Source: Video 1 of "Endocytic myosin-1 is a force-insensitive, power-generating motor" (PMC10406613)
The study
The authors purify the motor and lever domains of Myo5, a budding yeast (Saccharomyces cerevisiae) type I myosin needed for clathrin-mediated endocytosis, and measure its kinetics, motility and response to force in vitro, with and without phosphorylation at one site (S357).

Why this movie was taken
It is an in vitro motility assay, with no cells, using phosphorylated Myo5. The motor is held on antibody-coated coverslips, with calmodulin as light chain, and 1 mM ATP is present according to the caption. The bright objects are rabbit muscle actin filaments labelled with rhodamine-phalloidin; the myosin is not labelled. Eight panels, each a separate chamber, show the Myo5 concentration incubated before washing: 20, 30, 40, 60 nM (top row, left to right) and 80, 100, 150, 200 nM (bottom row). One frame per second, about 20°C, played back at 16 frames per second; no clock is printed. Scale bar 5 µm. A companion movie shows unphosphorylated Myo5.

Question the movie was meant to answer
How do actin filaments behave on surfaces prepared with different amounts of phosphorylated Myo5?

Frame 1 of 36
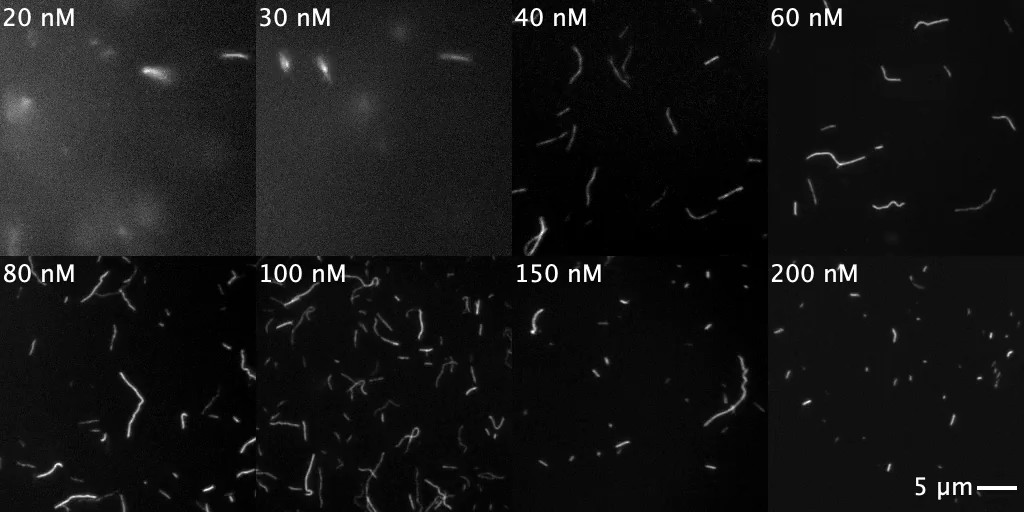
Myo5 motors, phosphorylated at S357 and held on the coverslip by antibody, form a lawn that can bind actin filaments and, with ATP, push them along. Each motor cycles between attachment, a power stroke carried by its calmodulin-bound lever, and ATP-driven release. Because the motors are fixed, the filament should glide, and since type I myosins walk toward the barbed end, its pointed end should lead. A motor that spends much of its cycle detached can't hold a filament alone, so the eight chambers probe how many motors are needed to capture actin and keep it moving.

At 20 and 30 nM, the surface captures little actin: most filaments are hazy, out of focus in solution, and one at 20 nM is sharp at one end and smeared at the other, probably held at a single point while the rest swings free. From 40 nM upward, filaments lie sharply in focus along their length, so enough motors are bound to keep them at the surface. At 150 and 200 nM most actin is already in short pieces, perhaps because dense motors pull on the same filament unevenly and break it, although the chambers may also have received different filaments. A single frame can't show gliding, so speed remains open.

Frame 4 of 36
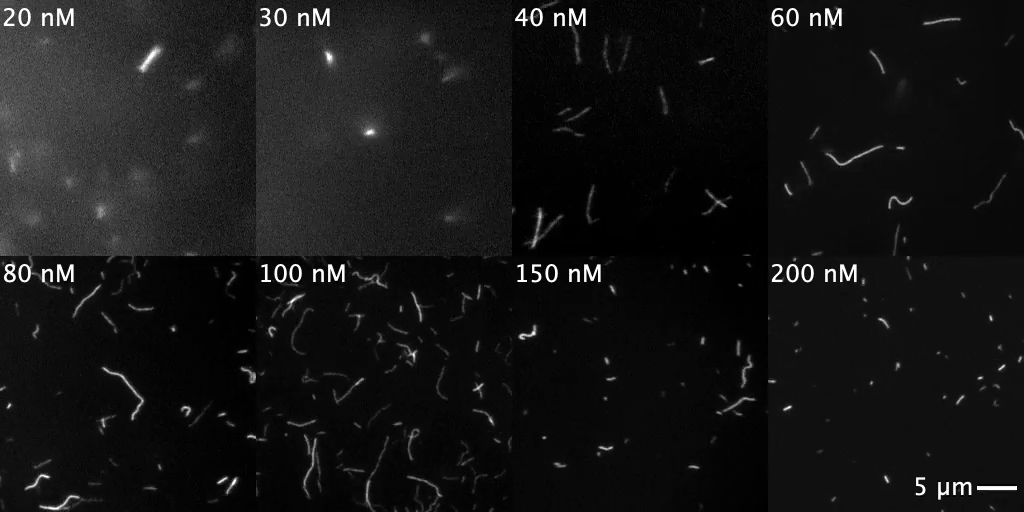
The phosphorylated motors are now clearly moving actin. At 80 nM the long kinked filament advances along its length while its bend stays nearly in place and the tail follows through it. That is what many fixed power strokes along one filament should produce, rather than drift. At 60 nM the long wavy filament also slides lengthwise. Both cover about 2 to 2.5 µm in 3 s, roughly 0.8 µm/s, and some filaments at 40 nM move comparably, so this far above the capture threshold, speed may not be set mainly by motor number.

At 20 nM the bright filament reorients between frames while staying in the same neighbourhood, consistent with pivoting on one or very few motors. At 30 nM filaments come and go, so attachments are probably too brief to sustain gliding.

At 150 nM the long filament becomes contorted and separates into what look like several pieces, supporting the earlier idea that dense motors buckle and break actin, though overlapping filaments could confuse this.

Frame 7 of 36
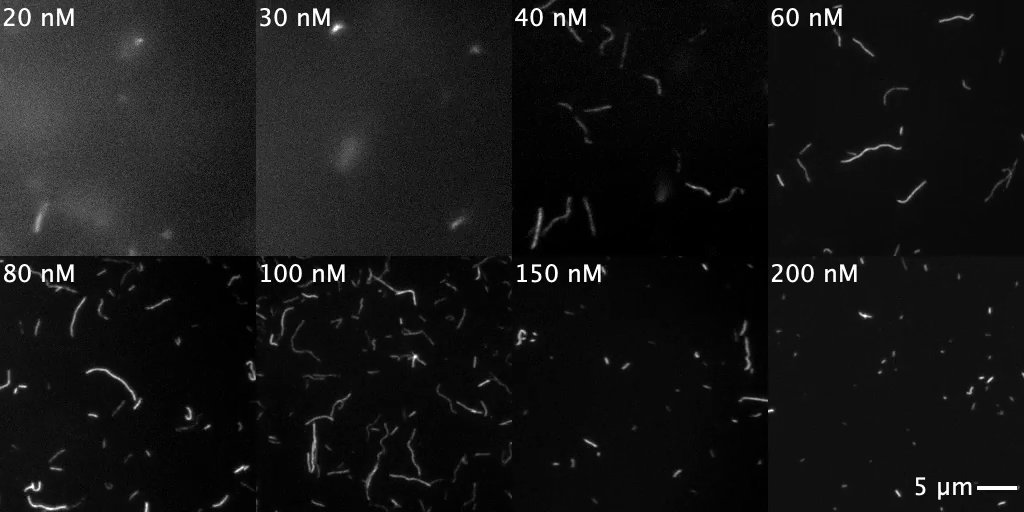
Motor number is now visibly deciding whether a filament stays on the surface. At 20 nM, the filament that had been pivoting swings round, blurs and fades within about 2 s, while another comes into focus elsewhere. At 30 nM, the central filament keeps one sharp end briefly, then becomes wholly hazy. Both probably lost their last attached motor, since few other heads were within reach to rebind before they diffused off.

At 60 nM the reverse happens: a hazy filament settles into sharp focus, stays, and bends, presumably as several motors engage it. The long filaments at 60 and 80 nM keep advancing lengthwise at roughly 0.7 to 0.8 µm/s, supporting the earlier estimate. At 40 nM, two crossed filaments slide apart, so motors drive each along its own polarity.

At 150 nM, a hooked filament folds on itself and resolves into an arc with separate bright pieces. Tight bending while many motors pull could have severed it, but one of those pieces is a bright spot that has sat still at the filament's kink since the start, so it may be a separate, stuck scrap of actin. The three parts of the longer filament that divided earlier now glide well apart, which remains the better sign of breakage.

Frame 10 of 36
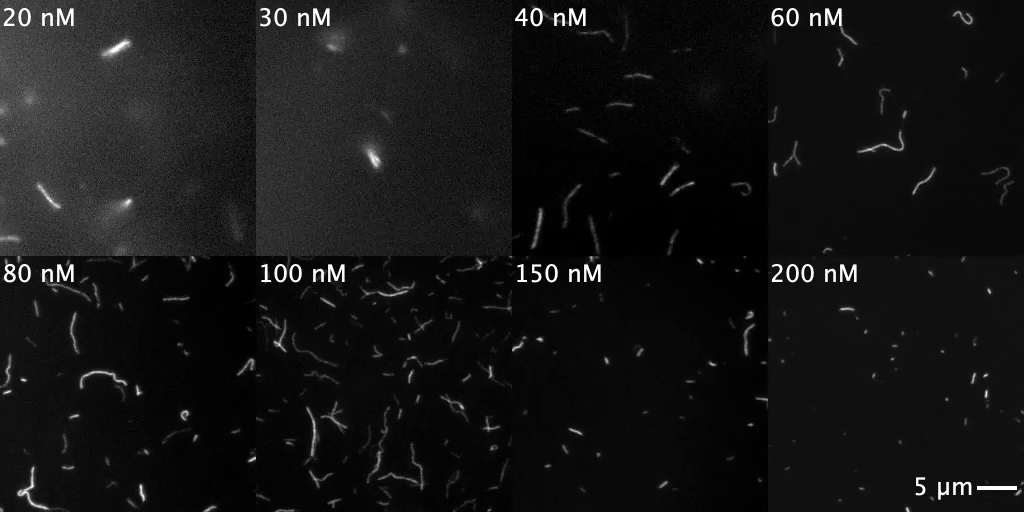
The motor lawn bends actin in two ways, by steering a free front onto a new course and by pushing a rear against a stalled front. At 60 nM, the long filament's front turns sharply aside but isn't slowed: it advances about 2 µm in 3 s, as the rear does, along the path of a short bright piece about 2 µm ahead. A very faint stretch joins the two, so that piece is probably this filament's own leading end, and the corner marks where it changed course. At 80 nM, the long filament's front also curls round without slowing. A nearby shorter 60 nM filament does buckle, its front stalling while its rear advances and folds into a hooked S. At 80 nM, a short filament curls into a tight ring at the spot where it has coiled and uncoiled since the start, as expected if an inactive head or surface defect pins one end. An intrinsic turning bias, known for Drosophila Myo1D (PMC10374968), is possible but untested here.

A short filament at 200 nM also glides at roughly 0.7 µm/s, further evidence that speed varies little once gliding is sustained.

At 30 nM, the central filament sharpens, swings to a new angle, then blurs again except at one end. My earlier inference that it diffused away was therefore too strong: it probably stayed tethered or rebound. At 20 nM, filaments similarly settle and swing without sustained gliding.

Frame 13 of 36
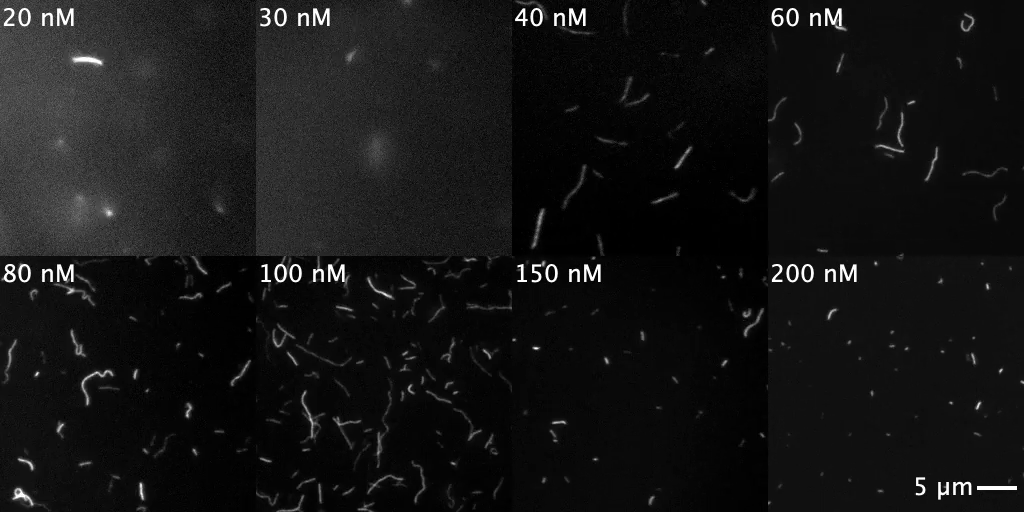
Motors along the 60 nM filament keep driving it round its corner. The trailing arm shortens and the leading arm lengthens, with the tail advancing about 2 µm in 3 s, as before, until a gap seems to open at the corner. This is probably breakage by bending, since actin has to pass through a tight curve while motors push along both arms, though a dim connecting stretch can't be excluded. At 80 nM, a straight piece slides clear of a tangle in which a second filament has looped. It carries only about two thirds of the label its filament had before the two met, so it too was probably severed, and fragmentation may not need the densest motor lawns.

Buckling is not always destructive. The tight ring at 80 nM opens into a short curved piece, but stays at the same spot, so its held end has probably not come free. The nearby arched filament keeps sliding lengthwise, though its rear crumples into a tight kink. A fixed turning bias alone would not readily explain the ring's opening.

At 20 nM, the upper filament vanishes into haze, then a filament lies sharply flat nearby, either a rebinding or a new capture. At 30 nM, the central filament alternates between one sharp point and haze in the same place, supporting a persistent tether.

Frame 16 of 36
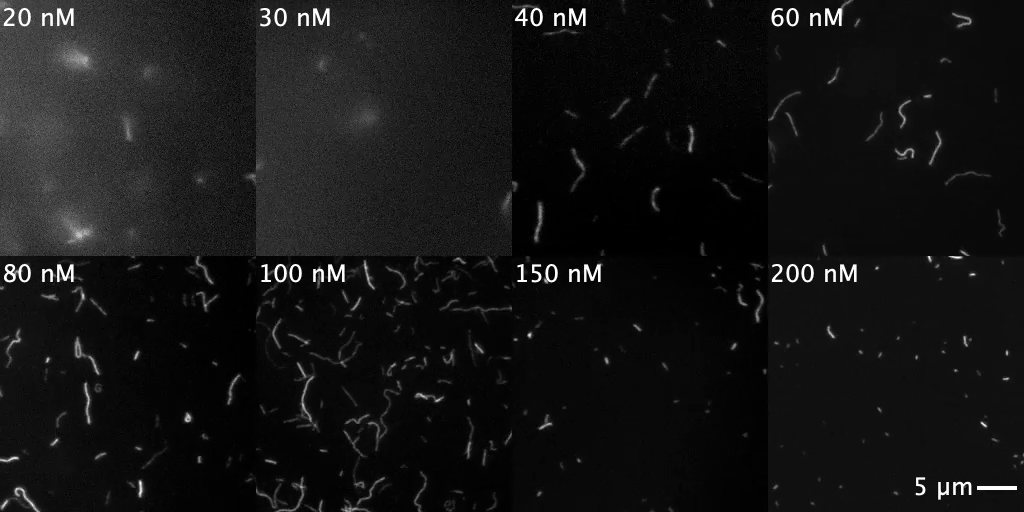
Breaking the bent filament at 60 nM releases its two arms to be driven independently. The upright piece slides away from the corner and bends into an S, while the other crumples into a compact zigzag within about 3 s. This confirms the severing suggested earlier. The crumpling fits motors pushing a rear whose front is stalled, though what holds that front is unknown.

At 80 nM, the arched filament breaks at the kink in its rear. The front two thirds pulls out nearly straight and advances about 2.3 µm in 3 s, again roughly 0.8 µm/s, while the rear third turns aside and slides off on its own course. The filament therefore straightens by losing its buckled part, and together the two pieces keep almost all of its label, as severing predicts. Buckling can thus end in breakage on lawns of moderate density.

At 20 nM, the bright filament lies flat and turns through about 60°, then blurs. Its centre also jumps nearly 3 µm within 1 s, several times the gliding speed, so it was probably diffusing near the surface and touching down repeatedly rather than pivoting on one fixed motor. At 30 nM, the central haze fades and reappears about 4 µm away, so my persistent-tether reading is now doubtful; transient contacts fit better.

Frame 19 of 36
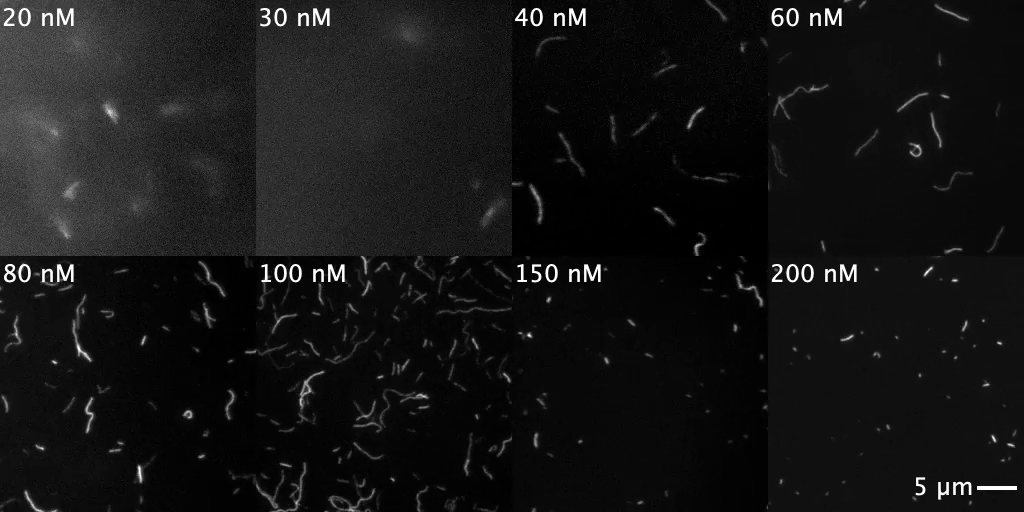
The motor lawn can release a buckled filament within seconds of buckling it, so some stalls are short. At 60 nM, both pieces of the broken filament change course: the S-shaped one slides out through an arc until it is nearly straight, and the crumpled zigzag opens into an arc, then a hook, then a small ring. Probably whatever held its front let go, and motors now drive it around its own curve. A hooked neighbour also straightens. Elsewhere the reverse occurs: at 80 nM the front piece of the severed arch buckles, its rear advancing about 2 µm while its front covers only half that, folding it into an S. Another 80 nM filament, the short coiled one, still hasn't left the spot it has held since the start, so not every hold is brief. These varied outcomes fit local resistance better than uniform turning, though the ring alone can't exclude a bias.

At 40 nM, filaments keep gliding at about 0.8 µm/s in focus. At 30 nM, the haze sharpens slightly, holds its place for about 2 s, then disappears, supporting transient contact. At 20 nM, flat filaments likewise last only a second or two.

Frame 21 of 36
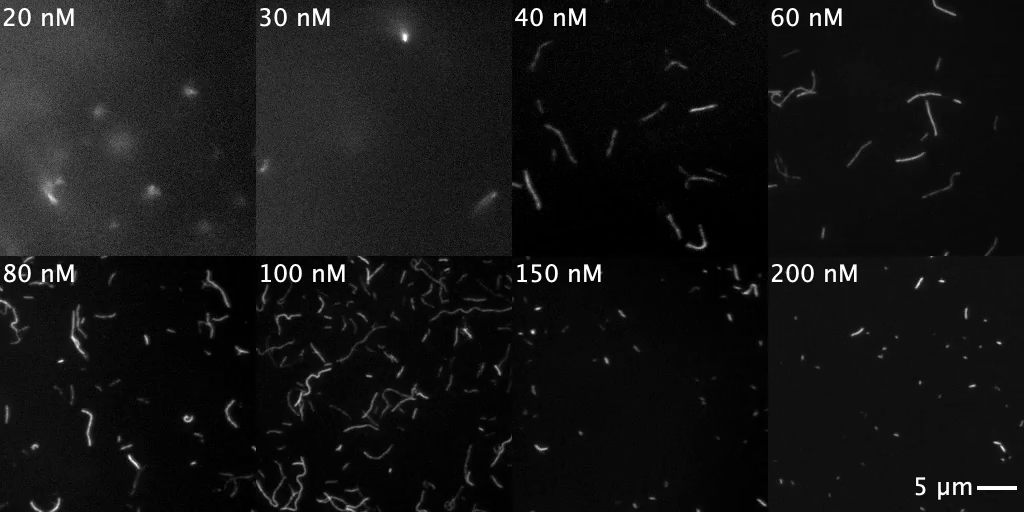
The motor lawn pulls coiled actin out straight as soon as the filament's front can advance. At 60 nM, the small ring opens into a hook after 1 s and lies almost straight after 2 s. Its circular path therefore lasted only briefly, which weakens a fixed turning bias and fits a temporary obstacle that let go. At 80 nM, a hooked filament and the S-folded one also largely unfold. The short coiled filament there uncurls into a hook and curls up again without leaving its spot, so its free part is still being driven while one end stays held.

At 40 nM, one filament bends and then straightens along a new heading, as if its rear had followed its front round a corner. The upright piece of the broken 60 nM filament still slides about 1.6 µm in 2 s, so severing has not slowed it.

At 30 nM, a hazy filament suddenly gains one sharp bright point with a faint tail, probably capture near one end. At 20 nM, filaments keep changing shape and focus each second, without sustained gliding.

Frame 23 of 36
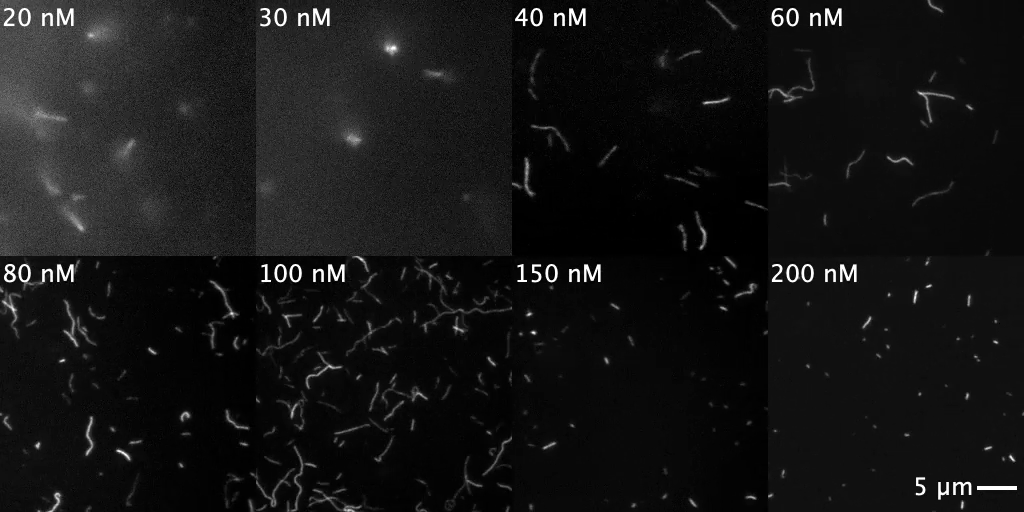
Phosphorylated Myo5 keeps driving actin at an undiminished pace while individual filaments alternate between buckling and release. At 60 nM, a nearly straight filament folds into an S within about a second, presumably because its rear kept being pushed after its front slowed. Meanwhile, at 40 nM, a hooked filament opens out almost straight and a neighbour slides about 1.6 µm in 2 s, still near 0.8 µm/s. The short held filament at 80 nM opens into a hook again, still at its old spot, so uncurling alone doesn't mean release. Simulated filaments pinned at one end over motors likewise rotate or beat in place (PMC12056559).

Capture at low motor density remains brief but is not rare. At 30 nM, two more filaments reach the surface, one going from haze to a sharp rod and the other brightening from a point, while a third fades. At 20 nM, three filaments come into focus along part or all of their length. Probably filaments meet the surface often, but too few motors are nearby to keep them gliding.

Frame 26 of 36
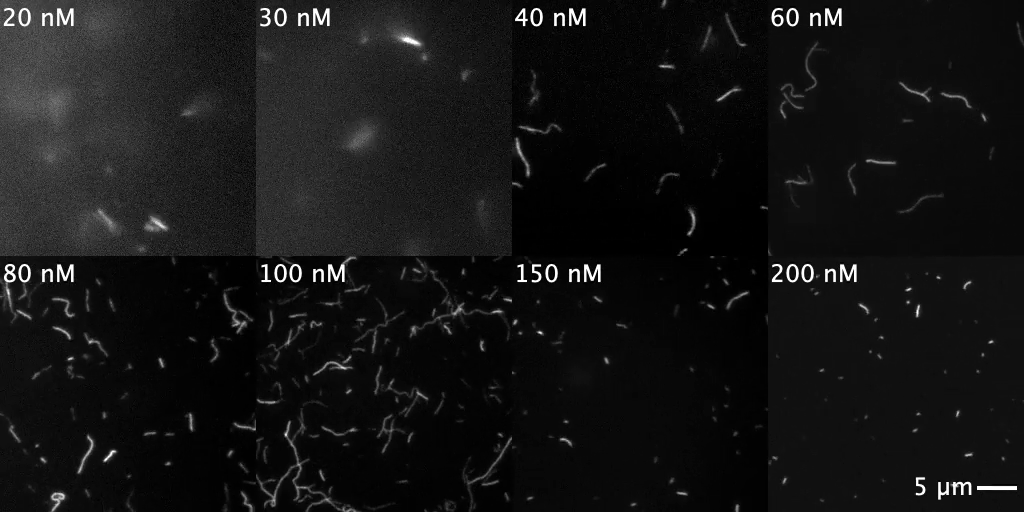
Phosphorylated Myo5 moves each filament along its own polarity, so crossing actin can separate. At 60 nM, two filaments that formed a T slide past one another and part within 3 s. The filament that had just folded into an S lies straight after 1 s, then glides on, covering about 2.6 µm in all over the 3 s, again near 0.8 µm/s. At 80 nM, the short filament that had coiled round one spot since the start finally straightens into a rod and begins to slide off. A faint speck of actin remains where it was held, perhaps a fragment snapped from its pinned end, so the hold was at a fixed point on the surface. The front of one wavy 80 nM filament turns aside and folds, and another crumples against its neighbours. Other filaments may therefore be a second source of resistance.

At 150 nM, one short piece stays in place while another nearby advances about 2 µm. This again fits an inactive head or surface defect pinning actin locally, though neither is visible.

At 30 nM, a filament held near one point swings, then lies flat after 3 s, probably as more motors engage. At 20 nM, flat contacts still turn over within seconds.

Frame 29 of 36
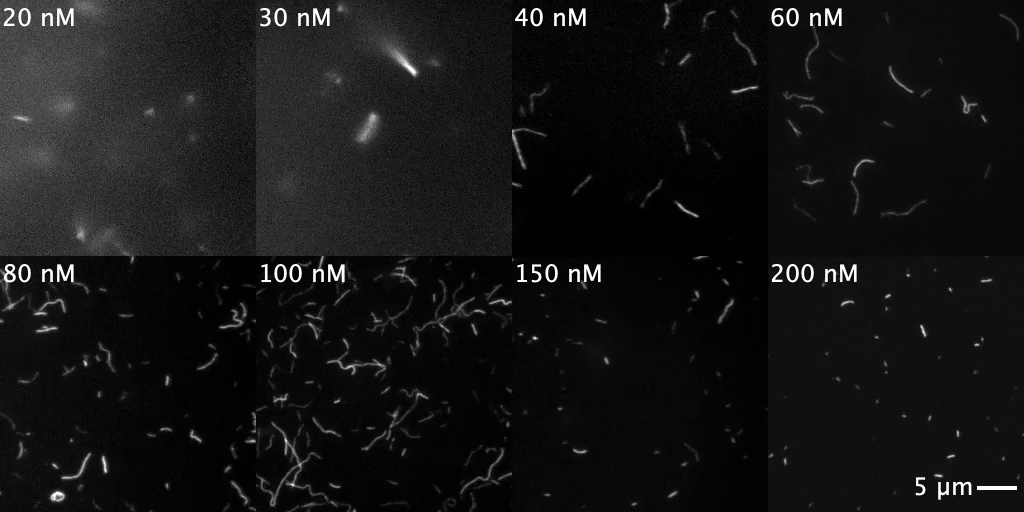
At 30 nM, too few motors are within reach to hold a whole filament down. The upper filament, flat 3 s ago, now keeps only one end sharp while the rest fans into haze, so the fuller engagement I inferred was brief. Its sharp end shifts about 3 µm over the last 2 s, more than steady gliding would give, so pivoting or rebinding probably contributes. The central filament goes from haze to a bright point and then a nearly flat rod, suggesting capture that spreads from one contact. Contacts at 20 nM again turn over.

At 60 nM, a wavy filament crumples into a knot while a short stretch at its front stays in place. The short bright piece that has always led it by about 2 µm stops at the same time, and a faint stretch still links them, so one hold near the leading end probably stalls both while motors go on pushing the rear. Another filament turns its leading end down behind an upright neighbour. At 80 nM, a loop tightens into a compact ring.

Elsewhere, a hooked filament at 40 nM straightens, and unobstructed filaments from 40 to 200 nM cover roughly 2 to 2.5 µm in 3 s. The stationary piece at 150 nM remains pinned, so some holds outlast the brief stalls seen earlier.

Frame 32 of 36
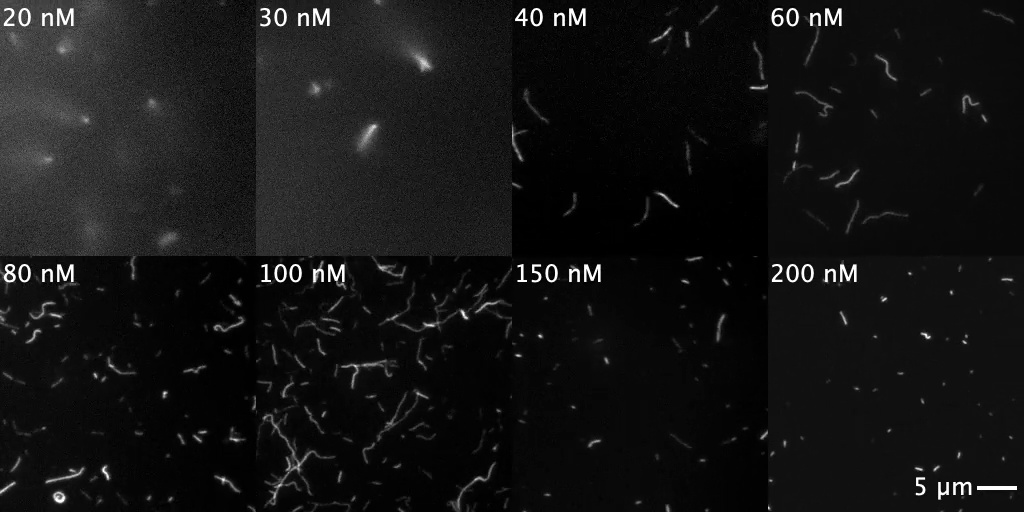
At 30 nM, a few motors can tether actin but not hold it flat. The central filament swings to a new angle in 1 s, shrinks to one bright point with haze, then reappears as a rod, all within roughly 1 µm. I suggested that its capture was spreading from one contact, but that didn't last; pivoting with occasional re-engagement fits better. The upper filament blurs completely, then regains a bright end nearby, probably by rebinding. At 20 nM, two filaments lie flat for about a second and are gone.

Buckling also occurs on the densest lawn: at 200 nM, a short rod curls into a hook and stays folded near the same place, while a curved neighbour straightens and glides on about 2 µm. At 60 nM the crumpled knot loosens into an arch without moving off, presumably still partly held. The 80 nM ring stays closed for all 3 s, so not every coil opens quickly, and the 150 nM piece remains pinned.

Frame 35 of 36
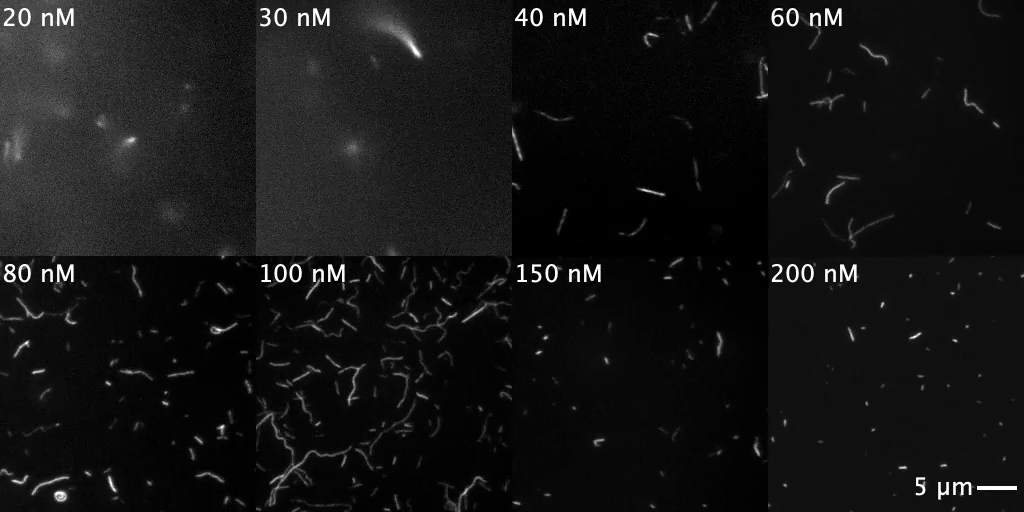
Phosphorylated Myo5 ends the recording much as it began: below about 40 nM the motors capture actin only briefly, and above that they keep it gliding. At 30 nM, the upper filament comes down into a sharp, flat rod within 2 s, then one end lifts back into haze a second later. The central filament shrinks from a rod to points and then to haze, probably having lost most or all of its motors. At 20 nM, contacts still change every second.

Held filaments continue to come free on denser lawns. At 200 nM, the folded rod opens out straight, and the 60 nM knot loops once and then unfolds, so both holds were temporary. At 40 nM, one filament hooks and straightens on a new heading while another curls. The 80 nM ring and the 150 nM pinned piece persist.

At 100 nM, long filaments still wind through the chamber, which weakens my suggestion that dense motors alone explain the short pieces at 150 and 200 nM; different starting lengths or earlier breakage may contribute.

